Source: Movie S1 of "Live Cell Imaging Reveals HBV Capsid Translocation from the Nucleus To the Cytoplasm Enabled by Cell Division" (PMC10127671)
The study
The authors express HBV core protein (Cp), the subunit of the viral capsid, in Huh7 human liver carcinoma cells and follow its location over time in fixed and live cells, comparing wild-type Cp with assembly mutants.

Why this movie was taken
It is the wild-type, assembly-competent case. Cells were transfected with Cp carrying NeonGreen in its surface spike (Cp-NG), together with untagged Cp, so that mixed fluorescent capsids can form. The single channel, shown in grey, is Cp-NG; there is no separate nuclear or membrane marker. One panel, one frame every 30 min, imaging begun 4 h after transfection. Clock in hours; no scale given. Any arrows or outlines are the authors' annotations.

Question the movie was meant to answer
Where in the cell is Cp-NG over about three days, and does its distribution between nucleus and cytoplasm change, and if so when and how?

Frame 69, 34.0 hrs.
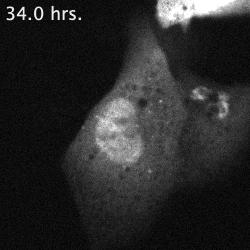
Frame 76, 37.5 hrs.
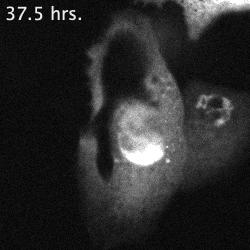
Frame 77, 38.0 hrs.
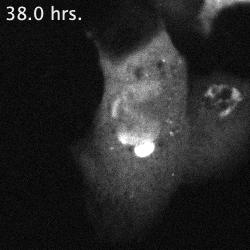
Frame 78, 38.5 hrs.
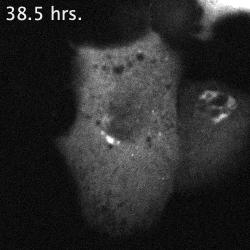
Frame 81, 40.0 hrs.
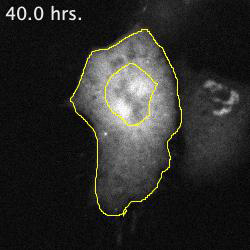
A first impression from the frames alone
Nuclear Cp-NG gathers at one pole, bulges out as a very bright oval, then disappears within about an hour. Seen: a lower-pole patch is already brighter at 35.5 h. It is a near-saturated crescent at 37.5 h while the rest of the nucleus is dimmer, and a compact oval projecting from the pole at 38.0 h. Only a beaded strip on the nuclear border remains at 38.5 h, and faint spots at 39.5 h. Inference: the sequence looks like demixing of Cp to one pole followed by herniation or extrusion of a Cp-rich mass, which would be an interphase exit route distinct from pore export and mitosis. Passive envelope rupture does not require this prior concentration. Compression, folding or tilting of the nucleus and a focal shift are the main alternatives, and the saturated signal prevents measuring the mass.

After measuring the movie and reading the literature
Viral protein leaves one nucleus before division
In one liver cancer cell, hepatitis B core protein piled up at one edge of the nucleus, bulged out as a bright blob beside a sudden hole in the cell, and spread into the cytoplasm about two hours before the cell divided, which looks more like a burst nucleus than ordinary cell division, although no marker of the nuclear envelope was filmed.

This rests on one event in one wild-type cell; 0 of 2 tracked mutant cells show it. No envelope or DNA marker was filmed, so rupture is inferred. The loss of nuclear signal and its timing are seen.

The cell is the paper's example of hepatitis B core protein leaving the nucleus at division. Until 38.0 h its nucleus is about twice as bright as the cytoplasm around it. Bright patches move about inside; the one at the lower pole at 35.5 h does not persist, so a steady gathering is not supported. A slit opens in the cell at 37.0 h and a large void lies against the nucleus at 37.5 h. In that frame a clipped crescent fills the opposite pole, and at 38.0 h a compact oval protrudes. From 38.5 to 39.5 h the nucleus is darker than its surroundings: N/C 0.76, 0.81 and 0.88, below 1 for all 225 measuring positions, while control disks in cytoplasm stay above 1.

Bright light falls from 382k to 20k units as dimmer light rises from 836k to 1,265k, in the same direction at four cut-offs. The balance is approximate, because clipping hides some bright signal and the total rises 8%. The neighbour keeps its brightness and sharpness. Protein therefore most likely moved into the cytoplasm. The cell stays spread until 39.5 h, begins rounding at 40.0 h and has divided by 41.0 h.

A bleb that burst is the best account (0.70 for barrier loss before normal breakdown). Compression beside the hole is a plausible trigger, known only from coincidence. Slow or early mitotic breakdown is the main rival (0.20): division follows soon, and N/C drifts back up. A texture test for condensed chromosomes did not discriminate. In the mutant cells the nuclear signal holds until mitosis. Demixing of core protein as the cause is not excluded and not shown.

The paper plots the drop but does not describe it. The wild-type trace in Fig. 4D falls at about 38.5-39 h, before the spike at 40.5 h, and the stills skip 37-40 h. The text credits division. Aphidicolin data in Fig. 5 and the mutant in Fig. 6B fit division as the usual route; only this showcase cell is a poor example.

Blebs that rupture, aggregate-driven ruptures, and spontaneous or Vpr-induced ruptures are known. Searches found none reported for HBV core protein. What is new is the cargo, in one cell.

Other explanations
(1) Early or prolonged mitotic envelope breakdown starting about 38 h: 0.20. For: division at 40.5 h; nuclear N/C drifting back toward 1. Against: S3 went from intact bodies to a plate within two frames and S2 spread in about two, while here a spread cell keeps a smooth dark nucleus for 1.5 h. A chromosome-condensation test by texture was tried: nucleus 0.104, 0.093, 0.076 in frames 78-80, below cytoplasm (0.106-0.158) and below S3 mitotic frames (0.180, 0.241), but metaphase frame 82 itself read 0.081, so the test does not discriminate well. (2) Folding, tilting or depth change: 0.06 as the whole story; it probably adds to crescent brightness (time-lapse optics are not stated; the paper's described microscope is widefield). It does not explain the cytoplasmic gain. (3) Cp demixing or a dense capsid mass that broke the envelope itself: about 0.15, a subset of rupture. For: clipped signal at least twice the nuclear body and beads left on the border; aggregates elsewhere cause ruptures. Against: patches moved, mass dispersed fast, void present. (4) Pore export or degradation: below 0.03; too fast, and total signal does not fall. (5) Splice or display artefact: below 0.02; neighbour steady.

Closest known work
Nearest opened in passages: PMC13761373, NLS-GFP time-lapse in mouse fibroblasts where blebs form first and then rupture; same sequence, no viral protein. What is left as new: the cargo is HBV core protein, in one cell. PMC11329780 (opened passages): nuclear polyglutamine aggregates cause blebs and ruptures (32.9% of 325 cells vs 2.0% of controls); nearest to the demixing reading, different protein, with envelope evidence this movie lacks. PMC7529418 (opened passages; review): spontaneous ruptures in about 8% of cultured osteosarcoma cells, and HIV Vpr herniation with escape of nuclear contents; so a tumour-cell rupture needs no viral cause. PMC9805091 (opened passages): parvovirus envelope disruption, mainly on entry. PMC8545122 (opened passages): HBV Cp flux by time and concentration; no rupture in the passages found. PMC13629346 (opened passages): drug-altered Cp location; no rupture found. PMC10127671 (source): same cell, attributed to division. PMC11883270 (abstract in search only): DNA density in blebs about half that of the nuclear body. Eight searches found no report of HBV core protein leaving through pre-mitotic rupture; they cover openly licensed titles and abstracts only.

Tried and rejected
Focal shift of the field: not supported, neighbour steady. Duplicate frames: none in 70-83. Loss of protein: total signal does not fall after the event. Steady polar build-up: rejected, ratio 0.88-1.02 in frames 73-75. ROI choice making the nucleus look dark: rejected, 225 of 225 below 1 with cytoplasm controls above 1. Chromosome texture as a mitosis test: uninformative, the metaphase frame was not separated. Bright-pixel count as a measure of loss in S3: uninformative. Mass of the oval: not measurable, clipped. Earlier statement that Cp stays 'without re-import': withdrawn, since N/C rises 0.76 to 0.88. Repeat elsewhere: 0 of 2.

